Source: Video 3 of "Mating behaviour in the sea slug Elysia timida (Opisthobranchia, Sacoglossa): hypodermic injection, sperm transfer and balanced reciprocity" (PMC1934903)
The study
The authors collected this small (< 2 cm) simultaneous hermaphrodite at Banyuls sur Mer, France, paired untreated individuals of about equal size in a 100 ml glass bowl, and watched whole mating sequences through a stereo-microscope to describe the behaviour and compare what the two partners do.

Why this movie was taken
It is part of the basic description of mating and shows two slugs in the last phase of a sequence. Single view, 640 by 480 pixels, apparently a video picture with a dark rounded border; no labels, clock or scale bar, and the playback speed is not stated. There is no staining: colours are natural. Animals are opaque white; the upper surfaces of the parapodia (side flaps) are mostly green from chloroplasts taken from food algae; red spots vary between individuals. The male opening is on the right side of the head under the right eye, the female opening at the front base of the right parapodium. The penis is transparent and elongated during mating.

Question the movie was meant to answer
How do the two partners position themselves and behave towards each other in this phase, and how does it end?

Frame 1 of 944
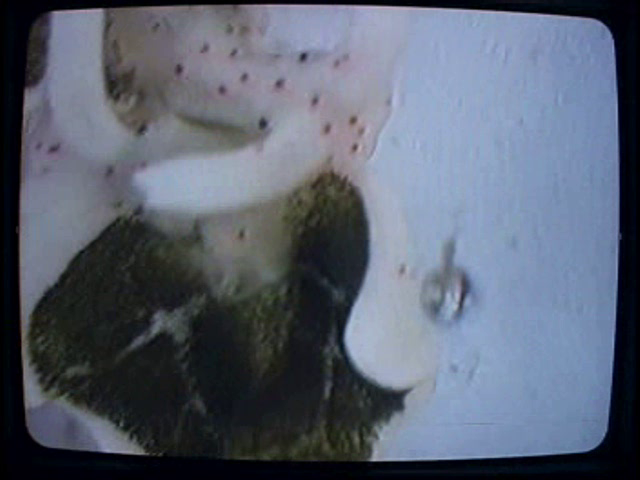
Two hermaphroditic slugs lie closely apposed, each carrying a complete male and female system, so either can give and receive sperm, perhaps at the same time. One of them, which I will call the partner, holds its parapodia spread rather than folded over its back. This exposes the digestive-gland tissue, dark green with chloroplasts kept from food algae, and the pale dorsal vessels branching back from the raised renopericardial hump. Those vessels normally carry haemolymph towards the heart. The outer margin of one parapodium is rolled up, so its pale, spotted outer face shows. The other animal, which I will call the nearer slug, rests its red-spotted, opaque white head and one of its rhinophores, the chemosensory head tentacles, over the partner's front. With the bodies overlapping, I cannot yet assign every part.

Geometry matters because the male opening lies under the right eye and the female opening at the front base of the right parapodium. To inseminate each other through these openings, both slugs must bring their right sides together, head to parapodium, and evert the flexible penis, probably by fluid pressure and muscle. In related sacoglossans, sperm can also be injected through the skin (PMC4926700), so the place of contact is informative.

The pair is evidently in contact, consistent with the late mating phase, but no transparent penis is resolved, so insertion and reciprocity remain unproven here. The movie can test how well the partners stay aligned, whether they act symmetrically, and which one breaks contact.

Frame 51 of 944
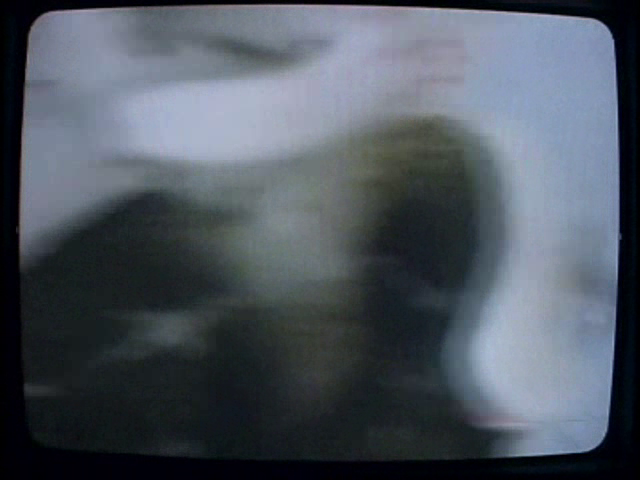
The pair stays joined and nearly motionless over this interval. The nearer slug's rhinophore lying across the partner's front, the red-spotted head tissue and the partner's spread green parapodium keep the same arrangement for as long as they can be resolved. The parapodial margin creeps slightly toward the bubble beside it while the head tissue keeps its place against the parapodium. This is either a small joint shift of the pair or drift of the bubble, and neither animal is visibly pulling away. The sudden enlargement and final smear come from camera zoom and movement, not from swelling or a withdrawal reflex.

Such stillness would suit sperm transfer, since a long, soft penis can stay in place only if the partners hold position, probably through sustained muscle tone and foot adhesion. Resting contact would look the same, however. No penis is resolved yet, so transfer and its reciprocity remain open.

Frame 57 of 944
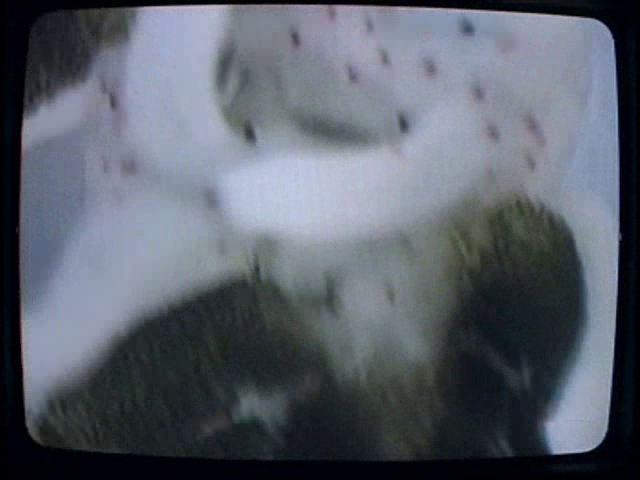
The slugs still hold their mating contact, and neither shows a clear pull, twist or retreat. As the view sweeps across them, the head's spots, the rhinophore lying over it, the pale renopericardial hump and the parapodial margin keep their spacing to within the blur. This supports the earlier reading that the smear was camera movement, not a withdrawal.

The wider view of the partner region helps with the geometry. A second dark green, white-edged surface appears beyond the other rhinophore, probably the other slug's parapodium. Two black spots near the rhinophores are probably the eyes of one head, useful landmarks because the male opening lies under the right eye. A head beside another animal's parapodium would fit the head-to-parapodium alignment needed for insemination, but I cannot yet tell which head belongs to which body or follow a right eye to a female opening. No penis is resolved, so sperm transfer remains an inference.

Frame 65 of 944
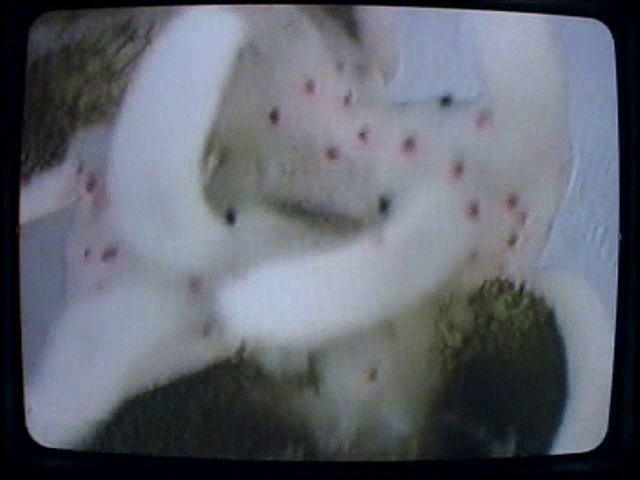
The slugs keep their heads together while the rhinophores remain mobile. As the view sweeps along the pair, eye-like spots, red spots and parapodia keep nearly the same spacing, but the nearer slug's rhinophore lying across the partner progressively swings away from the eye-like spots, toward the partner's parapodia. The other curved rhinophore may bend slightly too. Muscles acting against internal fluid probably drive this bending. It could help the slug sample chemical or touch cues from its partner, but a passive shift is also possible, and neither body retreats.

Another black, halo-free spot, near the base of a further rhinophore, now looks like an eye. I therefore withdraw the earlier pairing of the two black spots: they may belong to different heads. The heads would then lie side by side with bodies extending in opposite directions, an arrangement that could bring both right sides together for reciprocal mating. Which flank is which is still uncertain, and no penis is resolved.

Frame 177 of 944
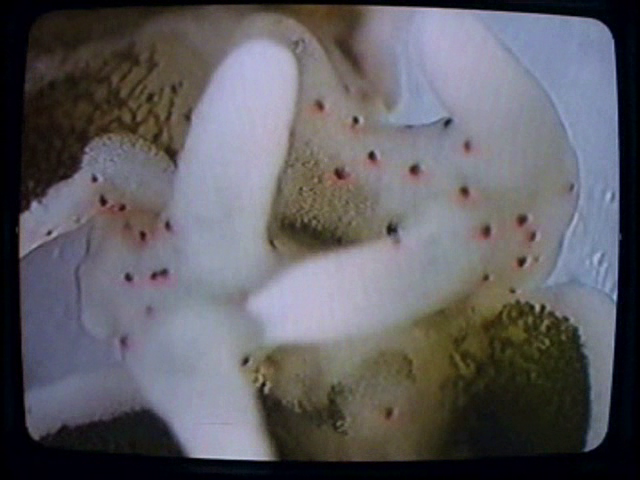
The slugs remain coupled head beside neck, and their layout is now clearer. Four eyes are distinguishable, two per head, each near a rhinophore base; the partner's left eye is exposed as its left rhinophore swings back toward its own body. The snouts point in opposite directions, so each head probably lies beside the other's neck. Seen from above, the two right eyes then face each other across the contact zone, supporting the earlier suggestion of right sides together. Both male openings could thus reach the other's right side, as reciprocal insemination requires.

The pair is not wholly still. The partner's head gradually draws back toward its trunk, its head spots coming about 7% closer to its renopericardial hump. This narrows the distance between the right eyes by about a fifth while the nearer slug's head keeps its proportions. Neck muscle contraction could adjust genital contact or begin disengagement; neither body separates. Rhinophores in both animals bend, perhaps sensing the other slug. Any penis would lie largely hidden between the necks, so sperm transfer remains unproven.

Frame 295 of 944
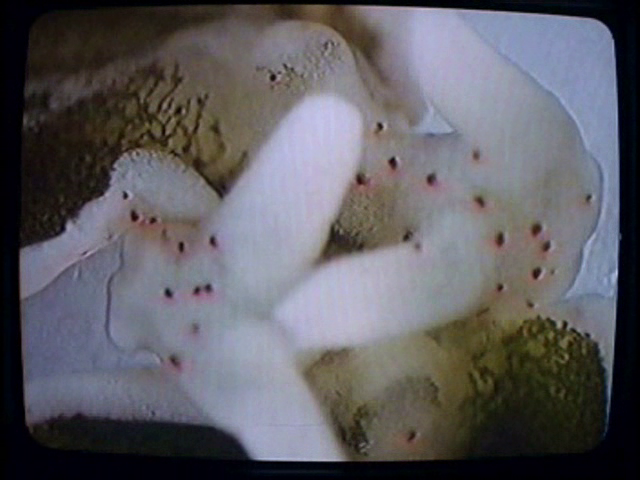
The pair stays coupled, and the gradual shortening seen earlier continues. The partner's head creeps a little further back toward its own trunk, so the distance between the outward-pointing snouts shrinks by about 6%, while the nearer slug's head and neck spots keep nearly the same spacing. The change is slow and steady, more like a sustained neck contraction or postural adjustment than a withdrawal reflex. Because the slugs face opposite ways, this slightly reduces the overlap of their heads and necks, so it could be early loosening, but neither lets go.

The partner sweeps both rhinophores backward, covering its left eye again; the right one also looks shorter, through contraction or tilt. The nearer slug's left rhinophore leans back more subtly, nearly closing the gap beside its neck. Head muscles probably produce these movements, although contact between the heads could also push the rhinophores. No penis is visible between the necks, so whether transfer is continuing remains unknown.

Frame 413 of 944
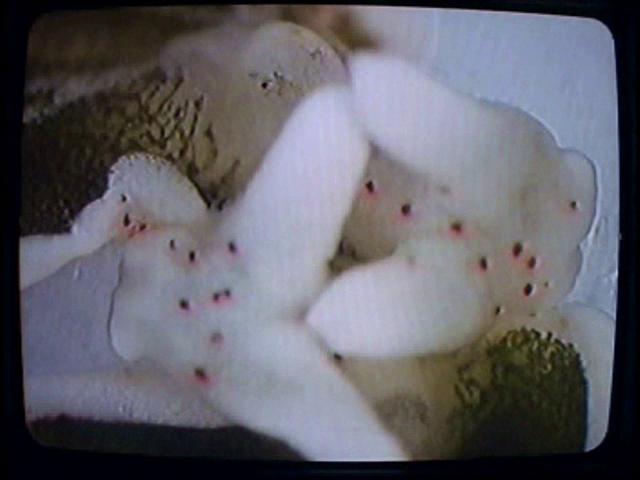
The partner goes on drawing its head back toward its own trunk, while the nearer slug mostly pivots, so the shortening remains largely one-sided. The partner's head spots come about 8% closer to its own parapodia. The nearer slug's head spots turn a few degrees about its renopericardial hump but stay almost the same distance from it. The outward-facing snouts come about a tenth nearer to each other, and the overlap between head and neck shrinks. Slow contraction of the partner's neck muscles probably drives this, and it could mark the beginning of release, but the bodies still touch.

The rhinophores also retract gradually. The nearer slug's right one becomes shorter and blunter, as expected when muscle shortens a fluid-filled tentacle, although tilt may exaggerate this. Its left one draws in until its tip appears to meet or cross the partner's right rhinophore. The partner's left rhinophore sweeps farther back over its trunk. Tactile exchange is possible, but so is incidental contact. No penis is visible, so the state of genital coupling remains unknown.

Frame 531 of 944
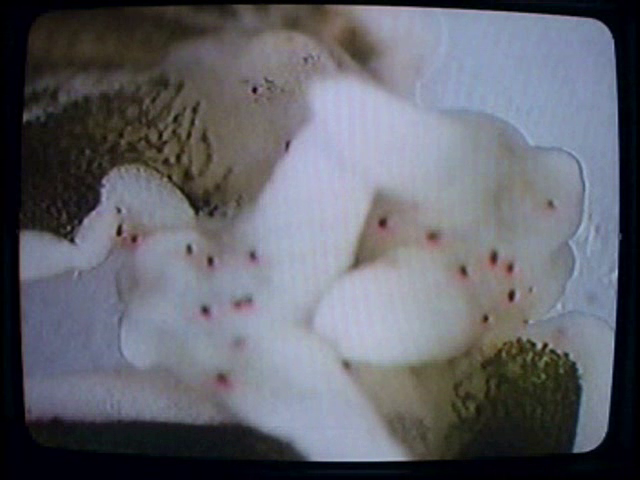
The partner still does most of the withdrawing. Its head and neck spots move about 9% closer to its own parapodia, while the nearer slug's head shifts only about 3% toward its renopericardial hump. Matching head spots on the two animals come about an eighth closer, mostly in the first half of the interval. The movement then nearly stalls, as if the neck muscles contract in bouts and then hold. This pattern fits slow loosening, but could equally be repositioning while still coupled.

The rhinophores move with the heads. The partner's right one rides with its head across the nearer slug's neck, covering one neck spot and uncovering another. The nearer slug's left rhinophore meanwhile folds against it until the tips overlap broadly; deliberate touch and simple crowding both remain possible. The nearer slug's right rhinophore becomes shorter and wider, as expected if muscle shortens a fluid-filled tentacle. The bodies remain in contact, and no penis is visible.

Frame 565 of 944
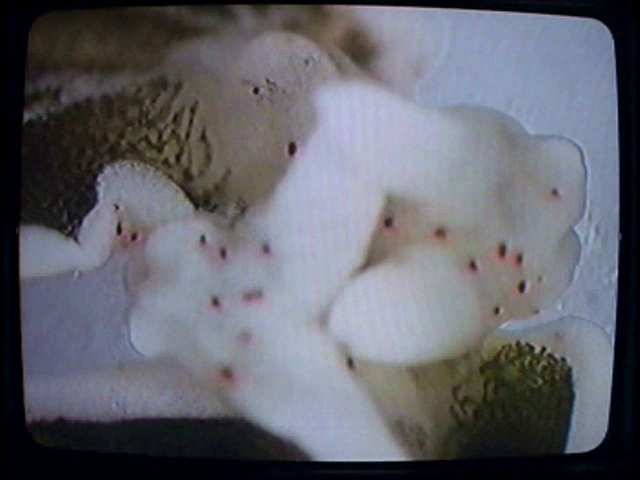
The two slugs' front ends now move as a mechanically linked unit rather than simply drawing apart. The partner's head resumes its retreat toward its own trunk, but the nearer slug's head goes the same way, away from its nearly stationary renopericardial hump. The distance between matching head spots therefore shrinks by only about 1%. Both heads move mainly in the early middle of the interval, then slow together. The partner's neck muscles probably pull while the nearer slug is towed, through still-joined genitals or just mucus and crossed rhinophores. Active neck extension by the nearer slug could look similar.

Each head also turns slightly. The partner's right rhinophore slides with its head, fully uncovering a dark spot on the nearer slug's neck. The nearer slug's head shifts off the partner's parapodial edge, opening a small notch, and its right rhinophore shortens slightly. This looks like early strain on the contact, but the necks remain together and no penis is visible.

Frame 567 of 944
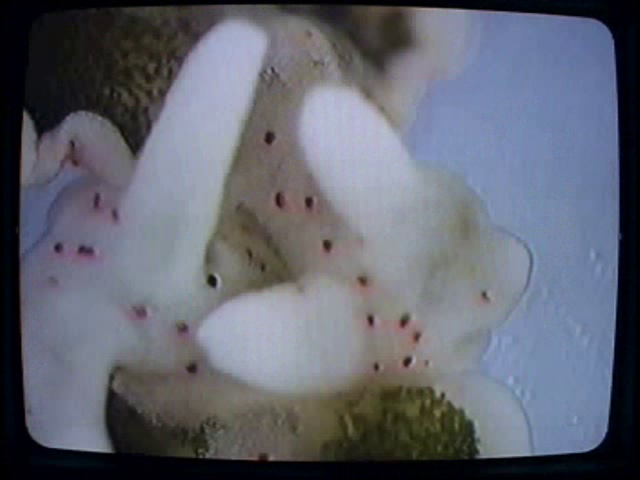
The pair is still coupled head beside neck, but the steady retraction has not simply continued. The abrupt change in pose and tint across two frames is almost certainly an edit, so I read no speed from it, and even the time order is uncertain. The nearer slug's head, neck spots and renopericardial hump keep their mutual spacing and appear turned together. The partner's head lies farther from its trunk, and matching spots on the two heads are roughly a quarter farther apart. Because the slugs face opposite ways, that means more head-neck overlap, so the earlier shortening was probably adjustable muscle tone rather than one-way release.

The partner's right rhinophore now stands clear of the nearer slug's left one, so their crossing was not a lasting link. Their parting exposes the partner's right eye and, beside it, an olive-brown, red-spotted fold against the nearer slug's neck. The male opening should lie near here, but an opaque, spotted fold looks more like head or neck skin than a transparent penis.

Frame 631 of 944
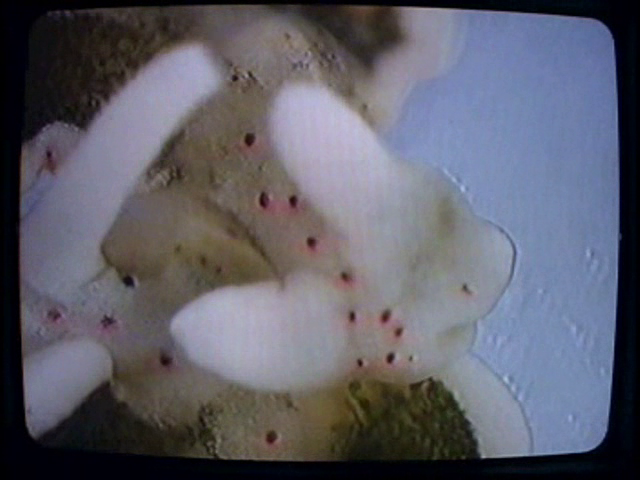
The partner now reaches farther along the nearer slug's side, the opposite of letting go. Its neck stretches steadily: the right eye and forward neck spots advance strongly while spots near its trunk barely move. The nearer slug's head and neck spots keep their spacing, so this extension is one-sided, probably produced by neck muscles squeezing against internal fluid. It brings the region under the partner's right eye, where the male opening lies, nearer the front base of the other's right parapodium.

Beside that eye, a smooth, translucent, unspotted lobe comes into view and broadens against the nearer slug's neck. Its position and clarity make it a better penis candidate than the spotted fold next to it, but it may be stretched neck skin partly unmasked by the backward-swinging right rhinophore. The fold's spots lag behind the eye, as expected for tissue stretching as the head advances. I see no tip or insertion, so sperm transfer stays unproven.

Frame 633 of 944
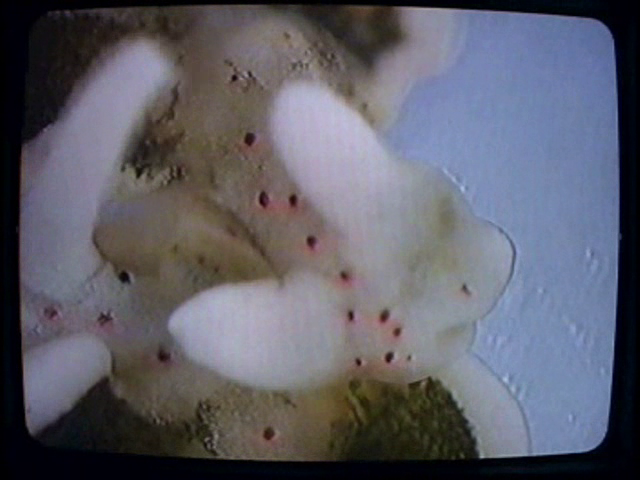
The partner's right rhinophore swings forward, toward its own snout, reversing the backward sweep of the last interval while the pair stays coupled. The rhinophore is blurred in mid-swing while the skin spots beside it stay sharp, so this is a real, rather quick muscular sweep of a fluid-filled tentacle, not a jump in the recording. The nearer slug's head and neck spots barely move. The partner's eye and skin spots, including the one nearest its trunk, shift slightly together, suggesting that its front end moved a little as a unit rather than stretching further.

The swing uncovers a dark patch with white granular skin on the nearer slug's side, toward its parapodial base, where the female opening should lie. No opening is resolved. More of the translucent lobe beside the partner's eye is also exposed, but it largely keeps its shape and moves with the head. Without a visible tip, it could be a penis or neck skin.

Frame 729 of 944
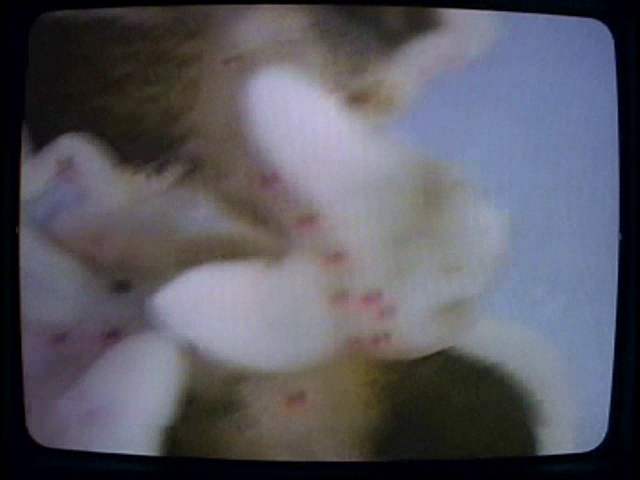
The partner swivels its head away from the nearer slug's flank while the pair stays coupled. Its right eye moves away from the other's parapodial base and the line from eye to neck spot turns by roughly 15°, yet their spacing hardly changes, so this looks like bending by uneven neck-muscle tension rather than another stretch or retreat. The last blur is camera movement, not a recoil.

Its rhinophores move in opposite directions: the right continues forward toward the snout, while the left sweeps back, covering a head spot until its tip reaches the nearer slug's right rhinophore. Mutual touch and crowding both remain possible.

These movements expose more of the nearer slug's dark digestive-gland branches and pale parapodial border, and more of the smooth lobe, which still bridges toward its neck. A faint red spot on or seen through the lobe weakens my penis candidate, since that would favour skin. A further pale, red-spotted fold with a bluish area appears beyond it, but its owner is unclear. Insertion and withdrawal remain unseen.

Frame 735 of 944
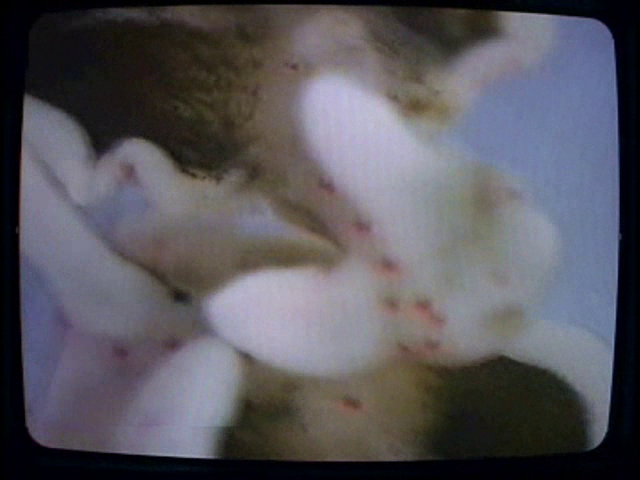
The pair holds its coupled pose over these few frames. Both heads, their spots and the touching rhinophores shift together as the camera moves, and any change in spacing is within the blur. The partner's head turn has therefore paused, and its neck muscles are probably holding the new posture.

The shifted view shows more of the partner's right rhinophore, running forward from beside its eye along the nearer slug's flank, with open water between it and the snout. It probably touches the pale parapodial border there, which would suit chemical or tactile sensing, though the position could be incidental.

The red-spotted fold of uncertain owner now appears continuous with the pale rim around the nearer slug's dark green digestive-gland tissue, so it is probably that animal's parapodial edge. The smooth lobe still bridges from beside the partner's eye to the nearer slug's head and neck, tapering there without stretching or slipping. It could be skin or penis, so insertion stays unproven.

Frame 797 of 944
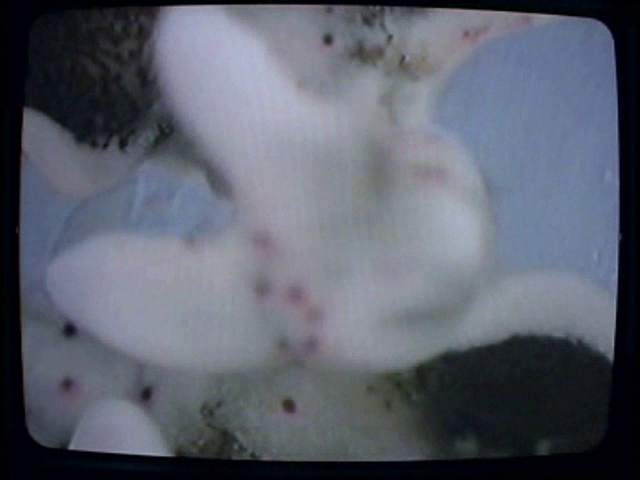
The nearer slug appears to lift its head off its partner, probably by raising and lengthening its neck with muscle acting on internal fluid. Its head spots and rhinophores spread apart and blur while the partner's skin spots stay sharp and change less, as expected if the head rises above the plane of focus. Most of the change comes as one fairly quick movement mid-interval, then slows. The left rhinophore comes to cover its own neck spots. The right one passes over the partner's eye and then clears it, leaving the partner's left rhinophore tip free. This could begin release or be another adjustment, since the necks still overlap.

The olive-edged lobe is now largely lost behind the raised right rhinophore. Between the partner's right-eye region and the nearer slug's parapodial base, a clear band stands out against the water: two thin outlines nearly a rhinophore's width apart, with the background showing through. It spans the route from the partner's male opening to the nearer slug's female opening and bridges the two animals as their heads shift. In another filmed pair of this species, a clear lobe that is probably an everted penis has the same glassy body and thin outline. The band is therefore probably the partner's penis, a better candidate than the lobe. A sheet of mucus could look similar, and neither end is resolved, so insertion is still an inference.

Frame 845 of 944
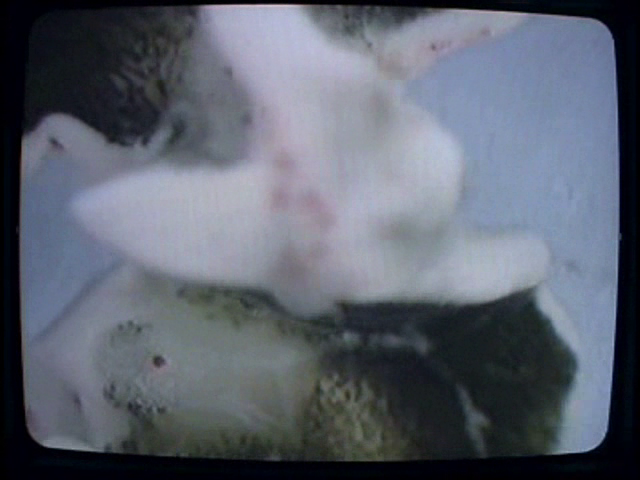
The pair begins to come apart, the strongest sign of release so far. From early in the interval the partner starts to slide toward its own head end along the nearer slug's flank: its neck spot and vessels shift past the nearer slug's parapodial fold, slowly at first and then fast in the last few frames. Its vessels move with the neck spot, so its trunk is probably crawling, not just its neck stretching. In the last third, the nearer slug also swings its raised head away. The distance from its head spots to the partner's neck spot nearly doubles, through both movements, although parallax from the lifted, blurred head exaggerates this. The head moves toward its left, as expected if unequal neck-muscle contraction bends a fluid-filled neck. The partner's neck border and more of the nearer slug's grey flank are now exposed.

The partner's right parapodium, already rolled at its margin, rolls farther inward, first turning a dark spot on its pale outer face into view, then narrowing the exposed chloroplast-rich inner surface. Its own muscles or pressure from the other's head could do this.

The head still overlaps that parapodium, so the slugs are not fully apart. The clear band disappears behind the nearer slug's right rhinophore early on; no penis withdrawal is visible.

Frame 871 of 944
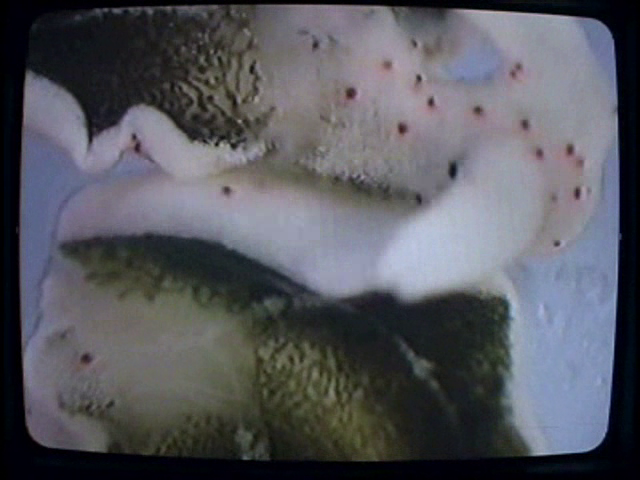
The slugs keep sliding past one another, each toward its own head end, and the slide is now faster and steadier, so release has become a movement of both whole bodies. The dark spot on the nearer slug's parapodial fold advances steadily while the partner's neck spot and vessels shift the opposite way, which camera movement alone cannot produce. Both are probably crawling forward on muscular, ciliated feet, although trunk contraction could contribute.

The nearer slug gradually lowers its head, bringing its spots into focus. In the last third, the head clears most of the partner's parapodium faster, carrying the right rhinophore along. This exposes the nearer slug's right eye and granular flank, and the partner's long, pale parapodial outer face, rolled up beside that flank.

Only the right rhinophore still clearly overlies the partner, and the flanks remain close. No penis bridges the newly exposed neck region, which favours completed genital release, but the area under the eye is partly hidden and withdrawal was not seen.

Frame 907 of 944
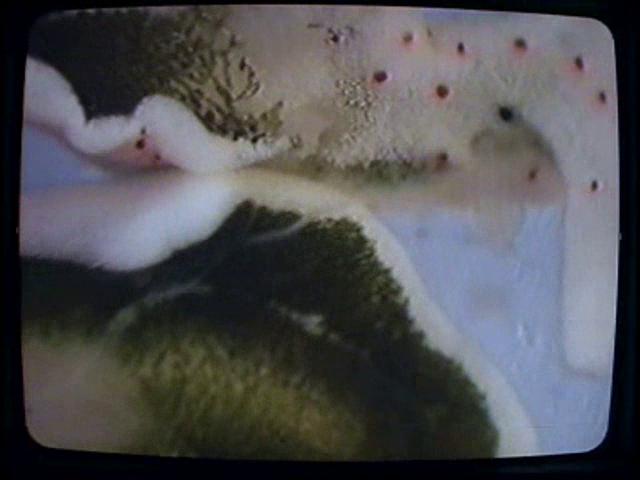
The slugs complete the release of their head-to-body contact and keep gliding past each other, each toward its own head end. The dark spot on the partner's parapodial face passes the nearer slug's fold steadily, while the nearer slug's right eye moves farther ahead of that fold, so neck extension probably adds to crawling. Their flanks still touch farther back.

The nearer slug's right rhinophore clears the partner early, then straightens into open water. Muscle acting on internal fluid probably extends it, though lowering into focus exaggerates its length. The partner's parapodium unrolls as it is freed, exposing more chloroplast-rich inner surface. The head's pressure may have added to the earlier inward roll, but the margin was rolled from the start well behind the head, so the partner's own muscle tone probably matters too.

As the rhinophore lifts away, it uncovers a translucent lobe that begins just beneath the nearer slug's right eye, where the male opening should lie, crosses the edge of the head and ends bluntly in the water. At first its far end lies against or over the partner's parapodial rim; then it comes clear and travels with the head, without being drawn out toward the partner. Its root and clarity make a penis not yet retracted the likeliest reading, though mucus or a skin fold remains possible; no insertion or retraction is seen.

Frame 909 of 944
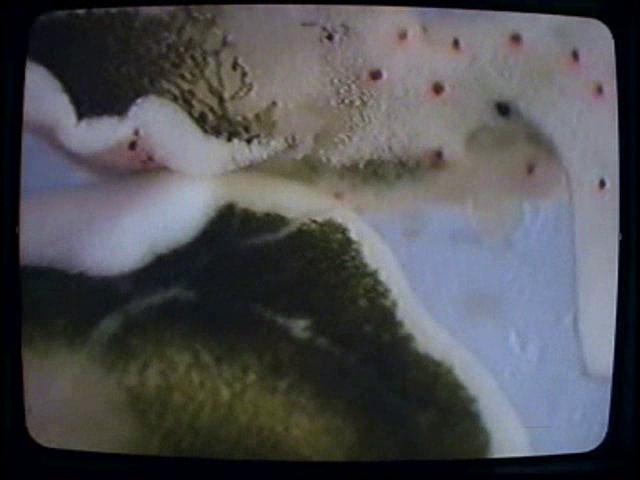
The slugs continue to slip past each other, each toward its own head end. The partner's dorsal vessels and parapodial rim shift back relative to the nearer slug's skin spots, uncovering a red spot low on the nearer slug's flank. The slip over this short step matches the pace just before it, so this is steady gliding, not a lunge. The partner's rim and vessels move together with little deformation, which fits crawling better than local folding.

The nearer slug's right rhinophore swings forward, away from the partner, while its head spots keep their spacing. Muscle probably bends the fluid-filled tentacle toward open water, where it could sample cues ahead.

The translucent lobe beneath that slug's right eye stays with the head and shows a clearer tapered end, still clear of the partner. This is compatible with a penis not yet fully retracted, but mucus or a skin fold remains possible. The flanks still touch farther back.

